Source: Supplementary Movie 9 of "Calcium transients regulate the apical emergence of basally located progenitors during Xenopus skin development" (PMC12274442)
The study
The authors ask whether intracellular calcium plays a part in apical emergence, the process by which progenitors lying beneath the embryonic skin of Xenopus insert into the surface epithelium and enlarge their apical surface. The main cell type studied is the multiciliated cell (MCC), which builds an apical actin network as it emerges.

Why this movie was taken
To follow F-actin and calcium together in the same living MCC, in a stage 21 embryo; no drug treatment is mentioned for this recording. Left panel: atub:UtrGFP, a reporter that binds F-actin. Right panel: atub:GECORED, a calcium sensor that brightens when calcium rises. The a-tubulin promoter restricts both to MCCs. Both panels appear in inverted grey, so darker should mean more signal. Confocal time-lapse; the printed clock runs from 0 to 600 s over 21 frames, so about 30 s apart if evenly spaced. No scale bar is visible in the frames supplied.

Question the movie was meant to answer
Do the F-actin signal, the apical outline and the calcium signal of an MCC change over these 10 min, and are any changes related in time?

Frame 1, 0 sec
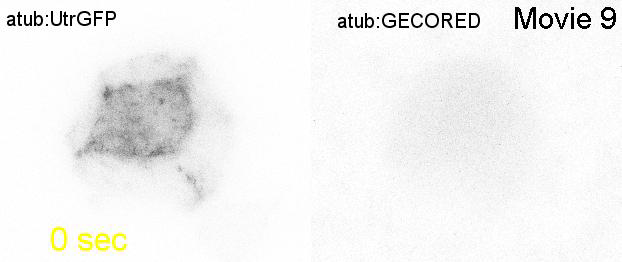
This multiciliated cell (MCC) appears to be partway through apical emergence, with a modest, actin-rich apical surface wedged among epithelial neighbours. In Xenopus skin, MCC progenitors are born in the inner layer, move outward, insert where outer-layer cells meet, and then widen their apical face. Other work attributes that widening largely to an apical actin network pushing outward against the neighbours' junctions, with medial actomyosin contraction able to oppose it. Calcium could act on either side, through actin assembly or myosin activation, so the experiment reads both in one cell.

UtrGFP shows F-actin across the apical face as an uneven medial meshwork, denser along the margin and at some corners. The outline is four-sided, with one corner drawn into a point, as expected if the cell is extending between neighbours along their junctions. A thin, broken actin strand lies beyond another corner; it may be a protrusion or part of the cell's deeper cortex.

GECO-RED is faint and diffuse, without a local hotspot, so calcium is probably near baseline. Its haze spreads wider than the apical actin, consistent with a broader cell body beneath a smaller apical opening. One frame cannot tell whether this surface is expanding, contracting or holding steady.

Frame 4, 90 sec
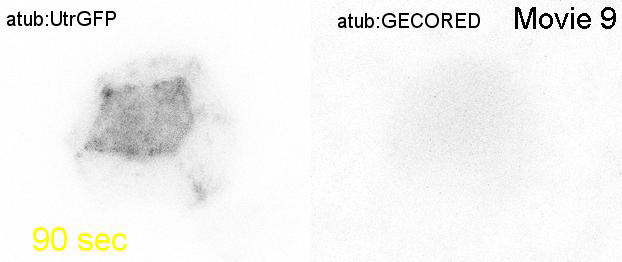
The MCC is remodelling its apical actin and drawing its apical face in slightly, by roughly 3–8% depending on where the edge is drawn, while calcium stays at its faint, diffuse baseline. Without a visible calcium rise, this activity is probably routine filament turnover, in which assembly and disassembly, with some myosin-driven rearrangement, replace the network within tens of seconds.

UtrGFP shows the medial meshwork becoming more even and about 5% denser: the actin-poor patch on one side fills in, and a small medial punctum present for the first 30 s is gone by 90 s. One corner keeps its dense actin focus throughout, perhaps where the cortex is anchored to a junctional vertex. The drawn-out corner pulls in by 60 s, leaving a faint actin spot just beyond it, so a little of the cell's reach between its neighbours is withdrawn before any calcium signal.

The strand outside the apical face loses its near portion while actin gathers at its far end. That speed suits a dynamic protrusion or deeper cortex, although a slight focus change could contribute.

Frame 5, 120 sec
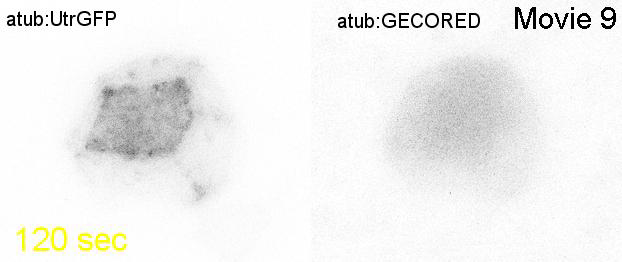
The MCC has entered a calcium rise: within a single 30 s interval, GECO-RED goes from barely visible to a clear signal across the whole cell body, strongest over its central and upper part. UtrGFP does not brighten with it, so a focus shift is an unlikely cause. A rise this fast and widespread probably reflects release from the endoplasmic reticulum, entry through plasma-membrane channels, or both. Any wave could have crossed the cell between frames, so its starting point is unknown.

The apical face keeps nearly the same outline and size. Its actin looks slightly clumpier, with small foci along the margin, but this is close to the earlier turnover and cannot yet be called a calcium response. Any actin assembly or myosin contraction triggered by calcium may need longer to appear.

The brightened body reaches out to the separate actin strand, supporting the view that the strand belongs to this MCC's deeper cortex or a basolateral protrusion.

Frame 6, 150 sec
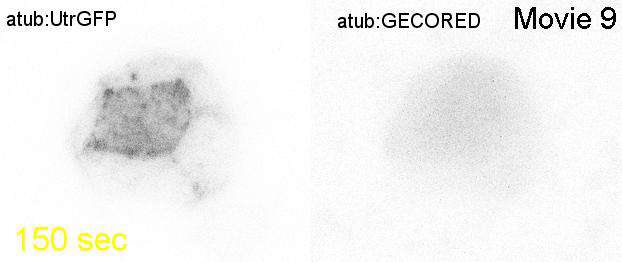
The MCC is already bringing its calcium back down, so the rise was a brief transient rather than a sustained plateau. GECO-RED loses over half of its gain within 30 s and fades across the whole body together, but it is still clearly above baseline, at a bit under twice the resting signal. Pumps probably return calcium to the endoplasmic reticulum and export it across the plasma membrane. With one frame near the top, the true peak and duration are unknown.

The apical actin is becoming denser as calcium falls. UtrGFP rises by about 5% across the medial network and gathers along the margin, although it thins in a medial patch near one corner. The apical outline may be starting to draw in, by a few per cent at most, so both changes could be the first sign of contraction, perhaps through myosin pulling the meshwork together.

A discrete actin spot, only faint at 120 s, now stands out just beyond the apical edge, perhaps a small protrusion or a piece of deeper cortex. Actin at the end of the separate strand weakens, consistent with a dynamic protrusion.

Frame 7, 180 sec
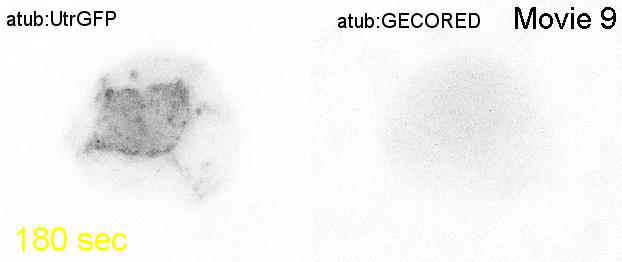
The MCC's apical face has contracted, losing roughly 5–10% of its area within a minute of the calcium rise first being seen, while calcium falls towards baseline. GECO-RED still stands about a third above its resting level, with roughly a fifth of the rise left to clear.

UtrGFP shows several edges moving inward rather than only one: a shallow dip between two corners sharpens into a notch, the neighbouring sides shift in, and the drawn-out corner narrows to a thin point. The medial patch that had thinned fills in again and the network reaches about 8% denser than at 120 s. That gain roughly matches the lost area, so compaction could explain it without net filament assembly. In other MCCs, a calcium burst induced by light causes immediate apical contraction that depends largely on non-muscle myosin II (PMC11942550). The same route probably operates here, but myosin is not imaged, and one transient shows order, not cause.

Actin spots remain outside the margin, a new stub appears beside one lateral edge, and the strand is again traceable back to its corner, perhaps as a tether or protrusion linking the apical cortex to the wider cell body.

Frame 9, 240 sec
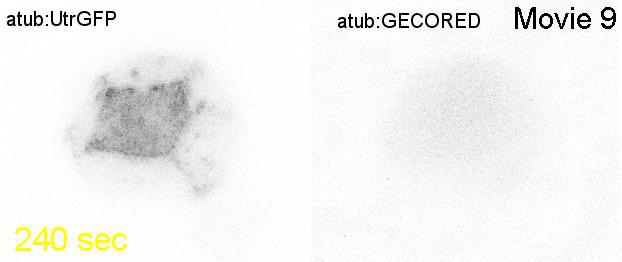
The MCC stays contracted at 210 s and shows the first hint of relaxing by 240 s, as its calcium completes its return to baseline. GECO-RED is within about a tenth of its resting level by 240 s, with no second rise, so the apical contraction outlasts most of the calcium signal that preceded it. Such a lag would suit myosin activity and crosslinked filaments persisting after calcium is cleared, though neither is imaged.

UtrGFP density passes its peak and falls by a few per cent as the face begins to widen, as expected if a compacted network is being let out. The small foci within the meshwork near one side are lost by 210 s, and the dense band along the margin opposite the notch thins, leaving a more uniform medial network. The notch persists between its two corners, with actin concentrated on either side and little in the gap, suggesting a local weakness in the cortex or sustained inward pull there.

The strand remains attached at its corner, supporting a link to the wider cell body.

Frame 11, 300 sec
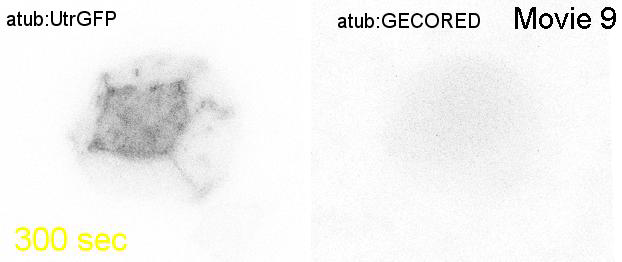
The MCC stays calcium-quiet and lets its apical face widen again in part, while its actin remodels most visibly outside that face. By 300 s the cell has regained perhaps a third of the area lost after the transient, and its medial UtrGFP has dropped back by a few per cent, so the contraction is relaxing incompletely. In other MCCs, relaxation and re-expansion likewise follow an induced calcium burst (PMC11942550). GECO-RED remains a faint haze with no second rise.

UtrGFP shows a second strand becoming clearer: the short actin stub beside one edge extends by 270 s into a bent strand running away from the apical face, and it persists and strengthens at 300 s. Meanwhile the older strand thins into a finer, straighter line still joined to its corner. These could be protrusions or cortical folds of the wider cell body beneath the neighbours, although a small focus change could also reveal them.

The medial meshwork becomes patchier again, with denser clusters by 300 s, and the drawn-out corner shortens slightly around a compact actin focus. The notch becomes shallower but is still present, so that local deformation is easing along with the rest of the face.

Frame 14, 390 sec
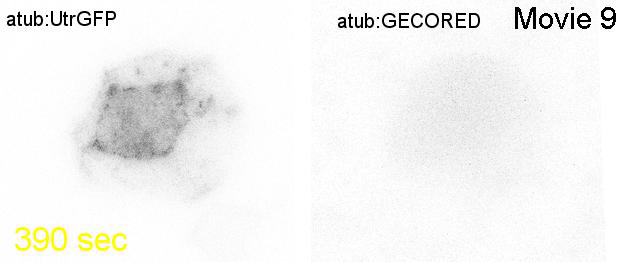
The MCC first strengthens and then takes apart its newer actin strand outside the apical face, while holding apical size within a few per cent and showing no second calcium rise. GECO-RED stays at its faint, diffuse baseline, so this remodelling needs no detectable whole-cell calcium elevation, although brief or local signals could be missed.

UtrGFP shows the older strand's link to the apical corner almost gone by 330 s, then its far end fading from 360 s. Over the same minute the newer strand brightens to its strongest, at 330–360 s, so the cell builds one while losing the other. By 390 s the newer strand has lost much of its outer part, leaving bright puncta near the apical edge. The loss of the older strand weakens my idea of a lasting tether. Filament disassembly or protrusion retraction fits, though a small focus change could contribute.

Within the apical network, actin thins toward the notched edge and stays denser toward the opposite margin, probably through uneven turnover or flow. Dense corner foci persist and the notch looks flattest around 330 s, suggesting that the local deformation relaxes between anchored vertices, with no clear net expansion or constriction.

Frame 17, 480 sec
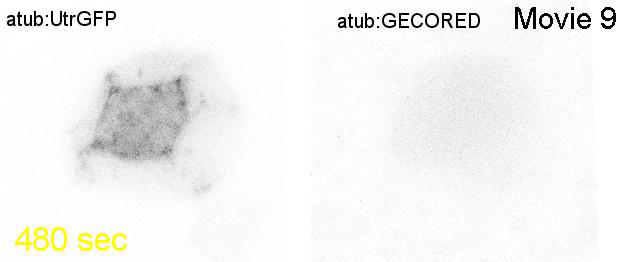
The MCC evens out its apical actin while holding its apical size steady, and calcium stays at baseline. The cell thus keeps rebuilding this network some six minutes after the transient without a detectable whole-cell calcium rise.

UtrGFP shows the gradient across the apical face weakening by 450 s: the region toward the notched edge regains a fine meshwork, and the opposite margin no longer stands out as strongly. Turnover that replaces filaments across the face would explain this better than one-way flow, which should have sharpened the gradient. One lateral edge becomes straighter and better defined, perhaps as cortical actin or tension evens out between its corners. The corners barely move, and the notched edge keeps its actin-poor gap between foci.

Outside the apical face, the newer strand's remains fade to faint puncta by 480 s, while a small actin cluster gathers farther out beneath the neighbours. Deeper cortex or a protrusion could be reassembling there, though focus could contribute.

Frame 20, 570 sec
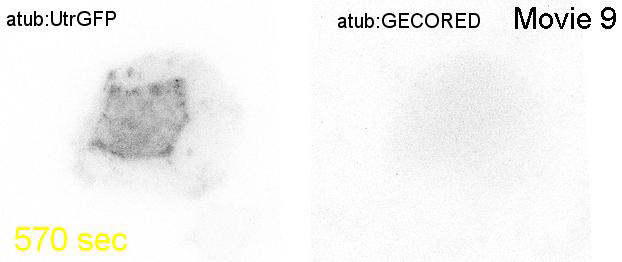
The MCC gathers actin into discrete patches along its notched edge while holding its apical area nearly constant, and calcium stays quiet. GECO-RED remains a faint haze, so more than seven minutes after the transient the cell still reorganises its cortex without a detectable second rise.

UtrGFP shows this edge resolving into a row of foci by 570 s, with the meshwork just behind it slightly thinner than on the opposite side. Local filament assembly, or myosin gathering existing filaments, could produce the row. Just beyond it, the actin spot that has sat there since the transient is faint, and a brighter spot appears beside it at 570 s, perhaps a small protrusion or a piece of deeper cortex. A short actin spur also stands out from one corner of this edge, as if the cortex were reaching along a neighbour's junction. A single frame cannot show whether the new spot will last.

On one side the margin bends more sharply, as if tension were focused at a neighbour's junction. The actin cluster farther out, where the older strand used to end, persists through 540 s before weakening at 570 s, so that reassembly lasted at least a minute.

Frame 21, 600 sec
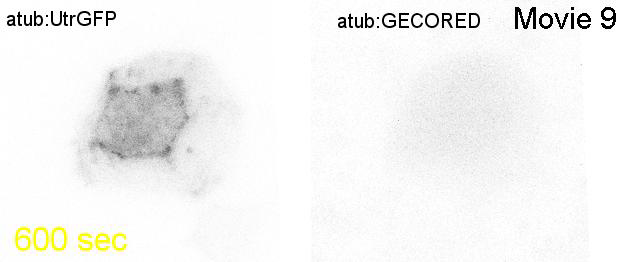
The MCC ends the recording with a smaller apical face than it began with, by roughly an eighth, and with its calcium quiet, still turning over cortical actin. GECO-RED shows only the resting haze, so the one transient, seen at 120 s and largely cleared by 180–240 s, had no detectable successor in this sampling.

UtrGFP keeps the foci along the notched edge, and they stand apart more clearly as the actin between them thins. The new spot just beyond that edge weakens within 30 s, so it was short-lived rather than a growing protrusion, while a compact punctum beyond another corner stays distinct. Along the opposite margin, actin draws into a finer, broken line with dense corner foci, probably through local assembly or myosin gathering filaments.

Over ten minutes, the clearest contraction and the densest medial actin came about a minute after the calcium rise and then partly relaxed. But a smaller inward drift and some densification preceded the rise, and remodelling long outlasted it. This cell therefore shows an order that fits calcium-triggered contraction, without demonstrating cause, and shows no apical expansion.

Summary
An MCC emerges by inserting between epithelial cells and widening its apical face. In other work, the cell pushes that face outward, while actomyosin contraction can oppose it. Here UtrGFP shows an actin-rich apical face above a broader cell body, with filaments rearranging within tens of seconds.

From 0 to 90 s the network turned over, became about 5% denser and drew in slightly while calcium stayed low. At 120 s GECO-RED rose two- to threefold across the whole cell body. Over half of the rise was gone by 150 s, about four fifths by 180 s and nearly all by 240 s. Between 120 and 180 s the apical face contracted by roughly 5–10%, its medial actin became about 8% denser, and a shallow dip in one edge sharpened into a notch. From 240 to 300 s the face partly widened, actin density fell back and the notch eased. Strands outside the apical face assembled and broke down, mostly after the transient. Actin foci later stood out along the margin. The cell ended about an eighth smaller at its apical face, so it showed no net expansion.

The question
The movie answers yes for change and partly for timing. Calcium changes once, in a transient first seen at 120 s. F-actin becomes denser, peaking at 180 s, 60 s after the transient was first seen, and returns towards its starting level by about 360–390 s. The apical outline contracts by 180–210 s and partly relaxes by 300 s.

The order, calcium first and then contraction with denser actin, fits other work in which induced calcium bursts make MCCs contract, largely through non-muscle myosin II, and then relax (PMC11942550). The density gain roughly matches the lost area, so compaction may explain it without net assembly. But a smaller inward drift and densification came before the rise, there was only one transient in one cell, and myosin was not imaged, so the movie does not establish cause. Slow fading or focus drift may add to the net loss of area, but the whole-cell outline hardly changed during the contraction itself.

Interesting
1. The contraction outlasts most of the calcium signal and relaxes only in part. Myosin activity or a crosslinked network may hold the new shape, so that repeated transients could act as a ratchet on actin organisation. Moderately sure of the pattern, unsure of the mechanism. Test by imaging myosin and calcium together through several transients, with and without a myosin inhibitor.

2. Actin strands beyond the apical face come and go within minutes, and calcium need not be raised; one strengthens while the other breaks down. They could be protrusions exploring between neighbours, as MCC precursors use filopodia to pull on vertices (PMC9616887), or folds of deeper cortex. Moderately sure they change, but focus shifts could contribute. Test with a membrane marker and fast z-stacks.

3. The transient fills the whole cell body within one frame interval, and the inward shift involves several sides, yet the sharpest bend is at one edge that already had an actin-poor dip. A weak spot in the cortex may decide where a global signal deforms the cell most. Low confidence from a single event. Test by uncaging calcium while imaging myosin and RhoA activity at several frames per second.

